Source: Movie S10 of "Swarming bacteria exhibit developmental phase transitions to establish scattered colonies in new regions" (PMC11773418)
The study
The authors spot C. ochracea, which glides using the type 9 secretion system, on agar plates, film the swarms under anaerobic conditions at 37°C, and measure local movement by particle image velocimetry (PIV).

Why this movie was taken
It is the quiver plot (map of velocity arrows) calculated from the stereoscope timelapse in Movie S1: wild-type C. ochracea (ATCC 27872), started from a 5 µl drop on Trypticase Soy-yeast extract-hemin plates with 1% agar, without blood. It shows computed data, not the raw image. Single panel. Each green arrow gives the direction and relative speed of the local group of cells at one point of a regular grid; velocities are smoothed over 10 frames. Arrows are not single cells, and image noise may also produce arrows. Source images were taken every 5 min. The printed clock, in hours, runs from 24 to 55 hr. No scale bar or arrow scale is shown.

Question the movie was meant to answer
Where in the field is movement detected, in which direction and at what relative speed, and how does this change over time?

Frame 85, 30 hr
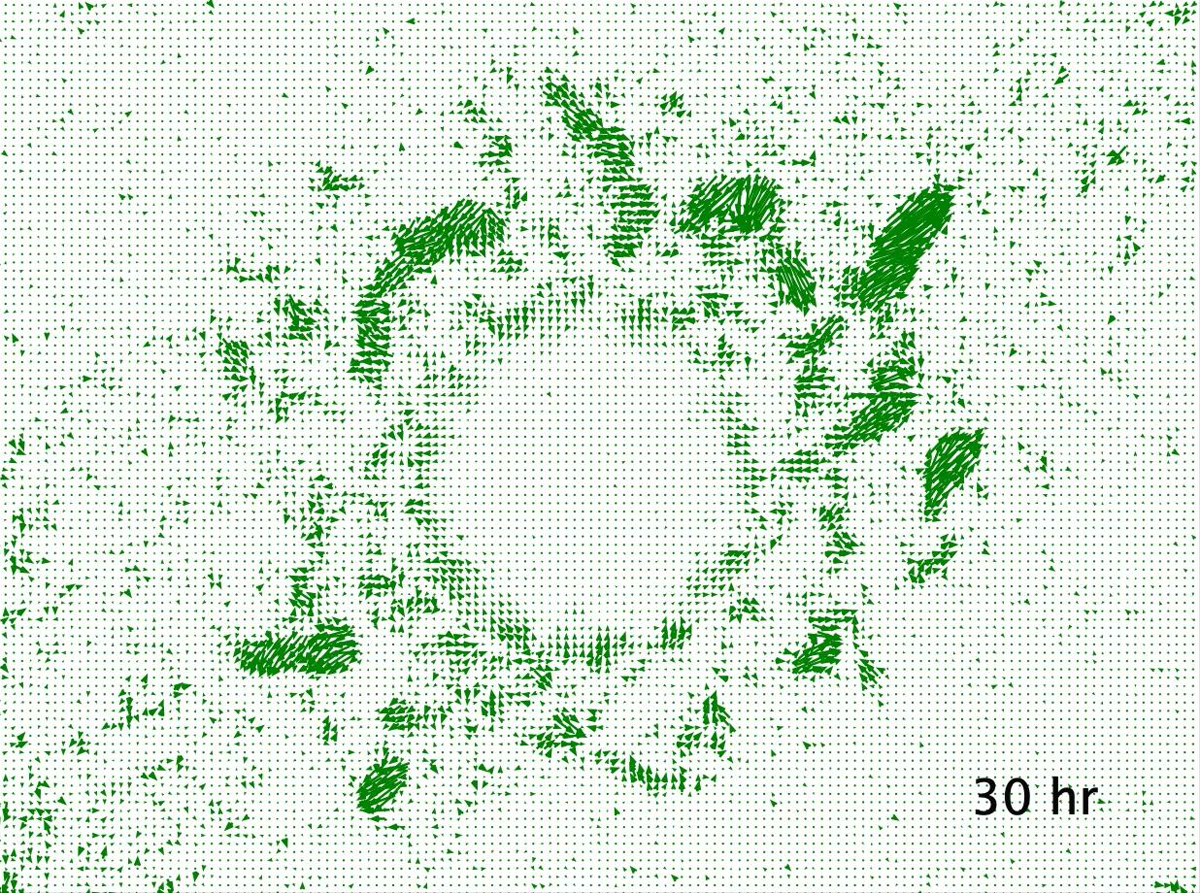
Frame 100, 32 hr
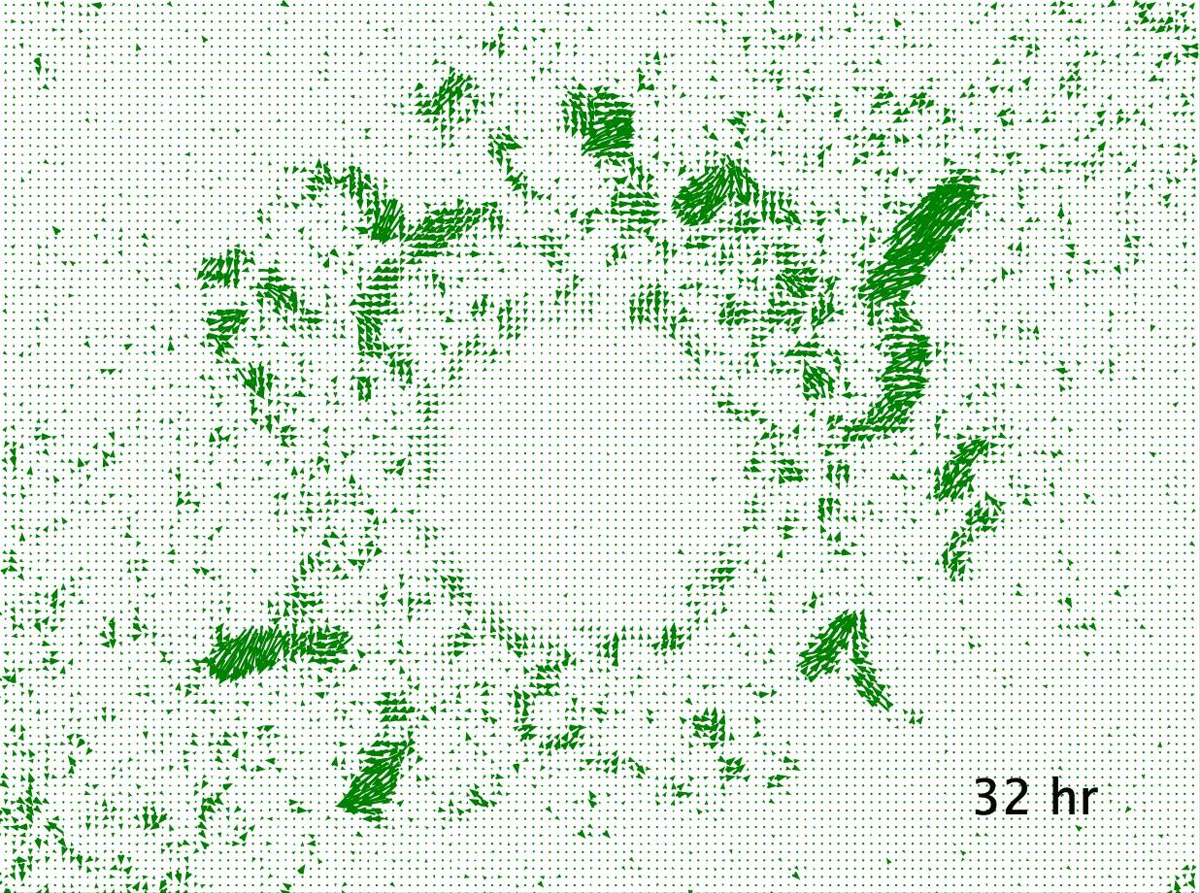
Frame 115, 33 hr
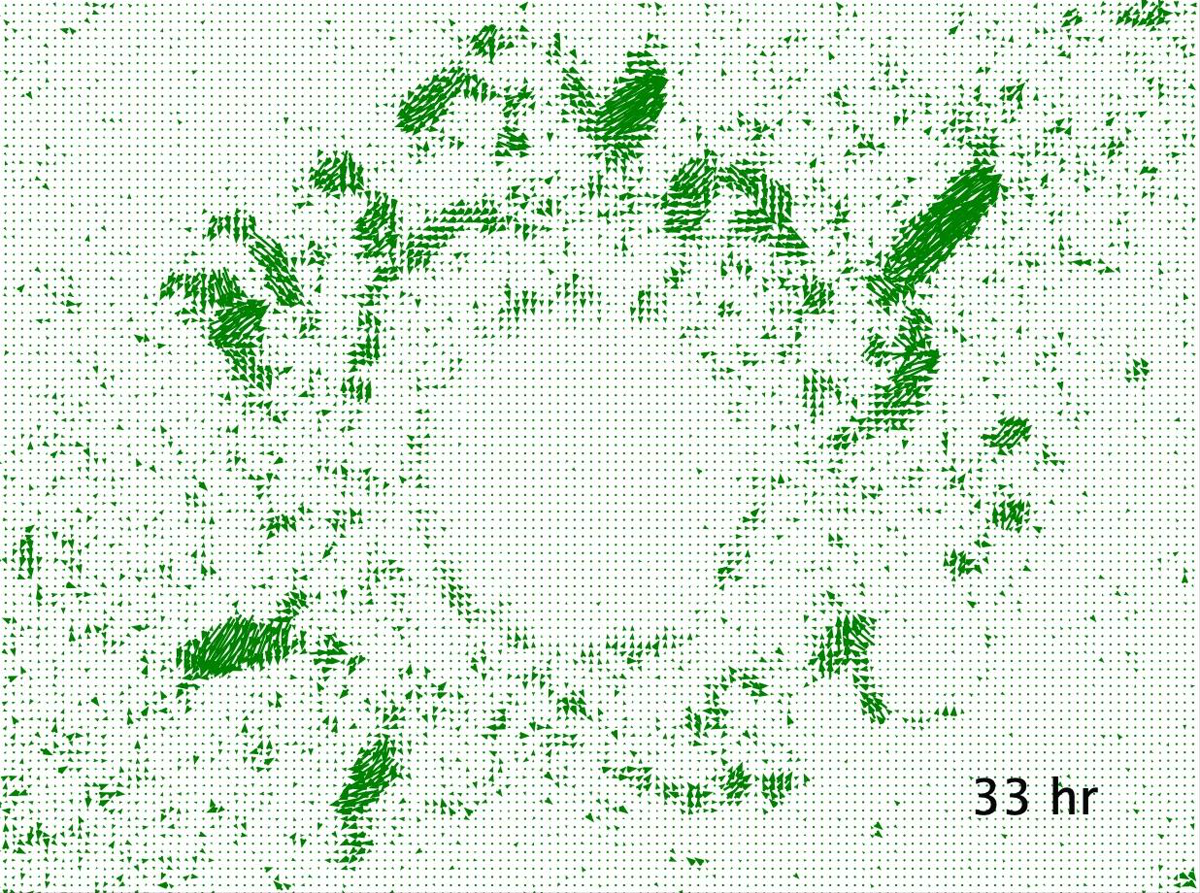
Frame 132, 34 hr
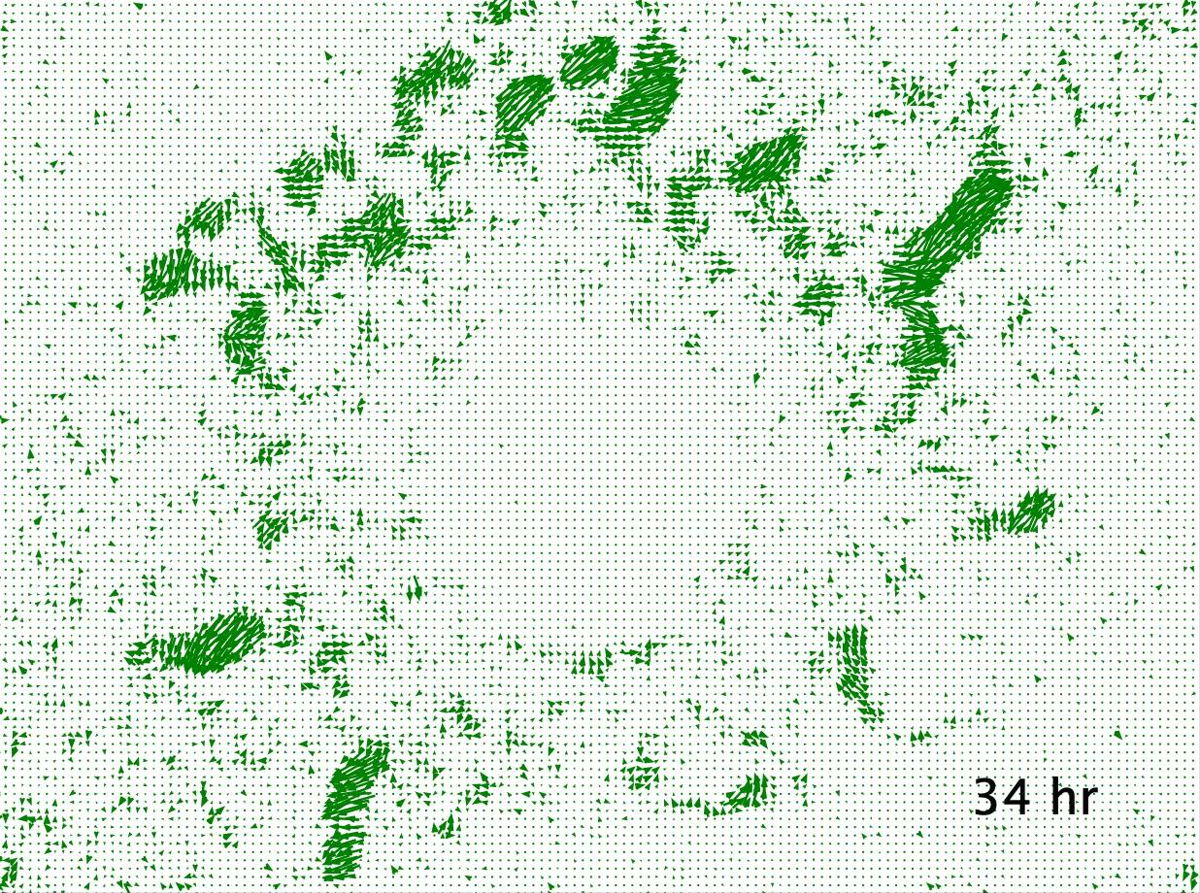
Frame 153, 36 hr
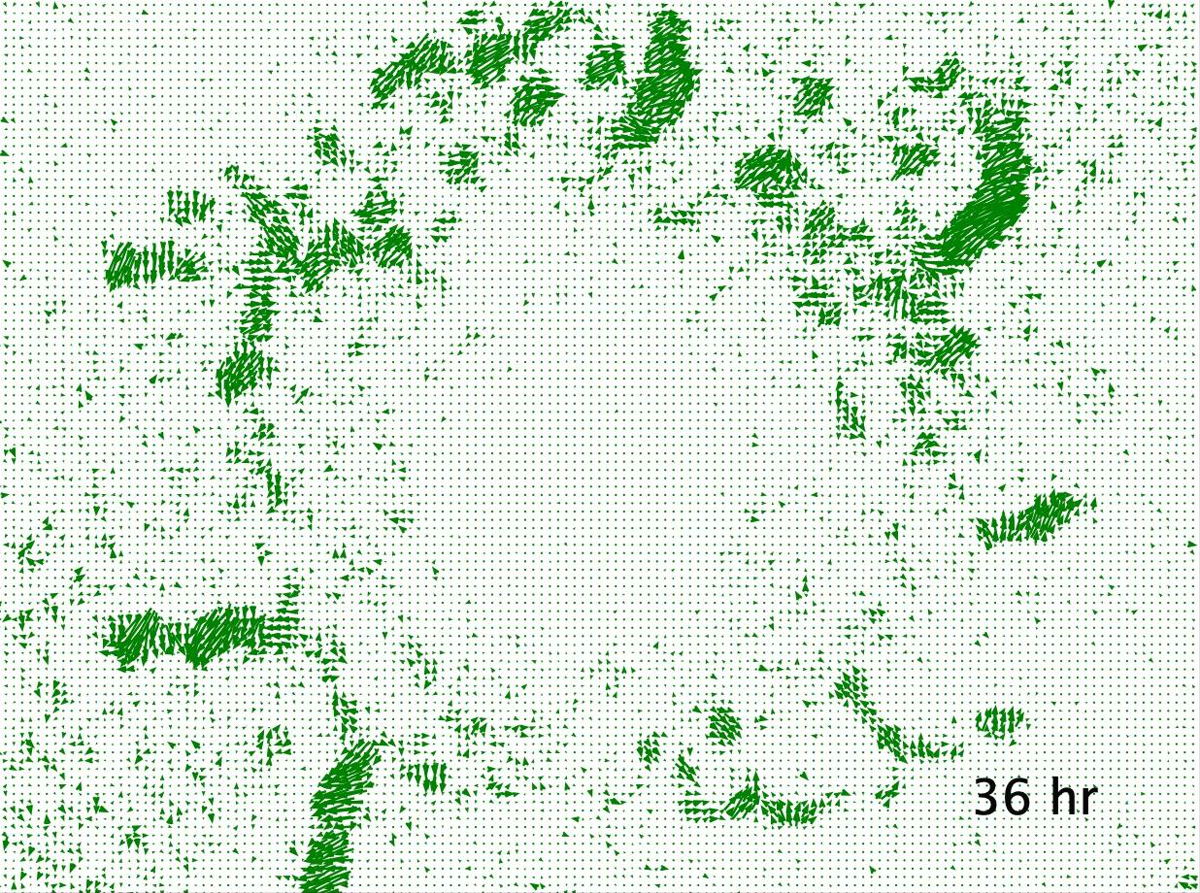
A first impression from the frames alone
Strands on every side drift the same way round the colony, then the shared bias disappears. Frames: from about 30 to 40 hr the long groups shift clockwise as displayed while also moving outward; by 47-51 hr the remaining groups move in mixed directions. Earlier notes put about 75% of moving points in the clockwise sense at 32-39 hr. Positions in the map are not affected by the inverted vertical arrow axis, so the drift can be read from displacement alone. Established: related type 9 gliders can show handed collective motion. Inference: a turning bias of single gliding cells becomes a whole-strand drift and is lost when strands break into clumps and small loops. Radial growth pressure would not give a common handedness. An agar tilt or one-sided drying would push all strands in one lab direction, not round the colony.

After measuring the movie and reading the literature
Clockwise swarm drift reverses in another swarm
In one of three gliding-bacteria swarms about 79% of moving points, but only 18 of 29 separate moving groups, swept clockwise round the colony for several hours, while another swarm leaned counterclockwise over the same hours, so a fixed swarm handedness is not supported.

Capnocytophaga ochracea swarms leave the mother colony as bursts and long thin wave fronts. Do the fronts share a handed drift round the colony that is later lost?

What speaks against it comes first. In the same swarm only 18 of 29 moving groups are clockwise at 32-41 h (p 0.26), and three groups hold about half the moving points. In S10, 19 of 32 arrow clusters shift clockwise in bearing, with no net clockwise drift; the upper-right strand hardly changes bearing, though the two lower-left strands do shift clockwise. South, south-east and a large top front go the other way. Neither of two other swarms repeats the pattern.

What holds is the point count. I used the raw film (S1), since S10's arrows are inverted vertically, and injected rods were recovered with correct sign. Motion leaned counterclockwise before frame 64; from frame 96 to 207, 74-81% of moving points went clockwise; by about 46 h the share was near half. A common sideways push or a misplaced centre does not explain this. A sign-flip test over groups is borderline (p 0.04-0.06), and dropping the four largest brings the share to 0.57.

The replicates do not show one handedness. S2 starts clockwise (0.65) and is 0.36-0.44 through the hours when S1 peaks, though by group its lean is not significant (9 of 27). S3 is clockwise from the start and weakens later. A fixed orbital handedness is unsupported; a weak, shifting tendency is not excluded.

My explanation, at about 65%, is a few fronts that happened to go clockwise. In S1 the elongated groups lie nearly radially and move mostly across their length (median 68 deg), as the paper's wave fronts do. This is partly built into optical flow, is weaker in S3, and fails in S2 (median 48 deg). Why each front took its side is untested, as is any link to single cells.

The paper reports local rotation: counterclockwise bias in two swarms, none in the third. My curl estimate agrees: 24 of 28, 13 of 17 and 31 of 49 groups counterclockwise, the last not significant. In S1 and S3 this opposes the orbital sense, so local turning does not simply become strand drift. No figure I viewed (2-5, S5-S8), passage read, or search gave motion round the colony centre. What is left is a poorly replicated asymmetry of a few fronts.

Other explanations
(1) Turning bias of single cells passed to whole strands as a fixed orbital handedness. For: S1 at 96-207 and S3 early lean clockwise. Against: S2 is counterclockwise over the same hours, S1 before frame 64 too. Needed and not possible here: single-cell tracks, gliding mutants, view from below. About 12%.
(2) A local handed rotation (already in the paper) that only sometimes appears as orbital drift. For: curl is counterclockwise on screen over the whole movie in 24 of 28 S1 objects (sign-flip p below 0.001), 13 of 17 in S2 (p 0.002), 31 of 49 in S3 (p 0.096). Against: in S1 and S3 this is opposite to the orbital sense, so it does not predict it; curvature and aperture effects are not excluded. About 15%.
(3) Camera drift, tilt or one-sided drying. Against: static texture shifts by a few tenths of a half-resolution pixel in most patches (one later S1 value 0.7; some large jumps in S2 and S3 patches, probably invaded by swarm) and the fitted common drift is small. About 5%.
(4) Inverted arrow axis. Real in S10 but my measures used raw pixels or positions. About 3%.

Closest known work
PMC11773418 (source paper, opened): nearest. Same swarms; local counterclockwise vorticity bias in two of three, wave fronts, late loss of vorticity. What is left as new: a per-swarm measure of motion round the colony centre, which is not reproducible.
PMC12239597 (opened, passages): T9SS motor rotation sense in F. johnsoniae; CW-only in GldJ deltaC8. Same: a handed motor that could underlie a turning bias. Differs: single tethered cells, no orbital drift of swarms in the passages returned.
PMC8481357 (opened, passages): collective movement of F. johnsoniae microcolonies. Differs: no handed circulation in the passages returned.
PMC10581220 (abstract opening only, not opened): rotating disk vortices in gliding cyanobacteria. Differs: organism and scale.
Six searches found no match for handed circulation about a gliding colony.

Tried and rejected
Common lab-frame push (fitted, small). Wrong centre (no change). Camera drift. Sign bias of the method (injected rods). The strict first flow pass saw only the brightest fronts, so it was redone with noise normalisation. Whole-movie object count (21 of 45 clockwise in S1) mixed time windows, so it was redone per window. S10 arrow directions not used because of the inverted axis. The general claim that all strands advance across their length was tested and failed in S2.

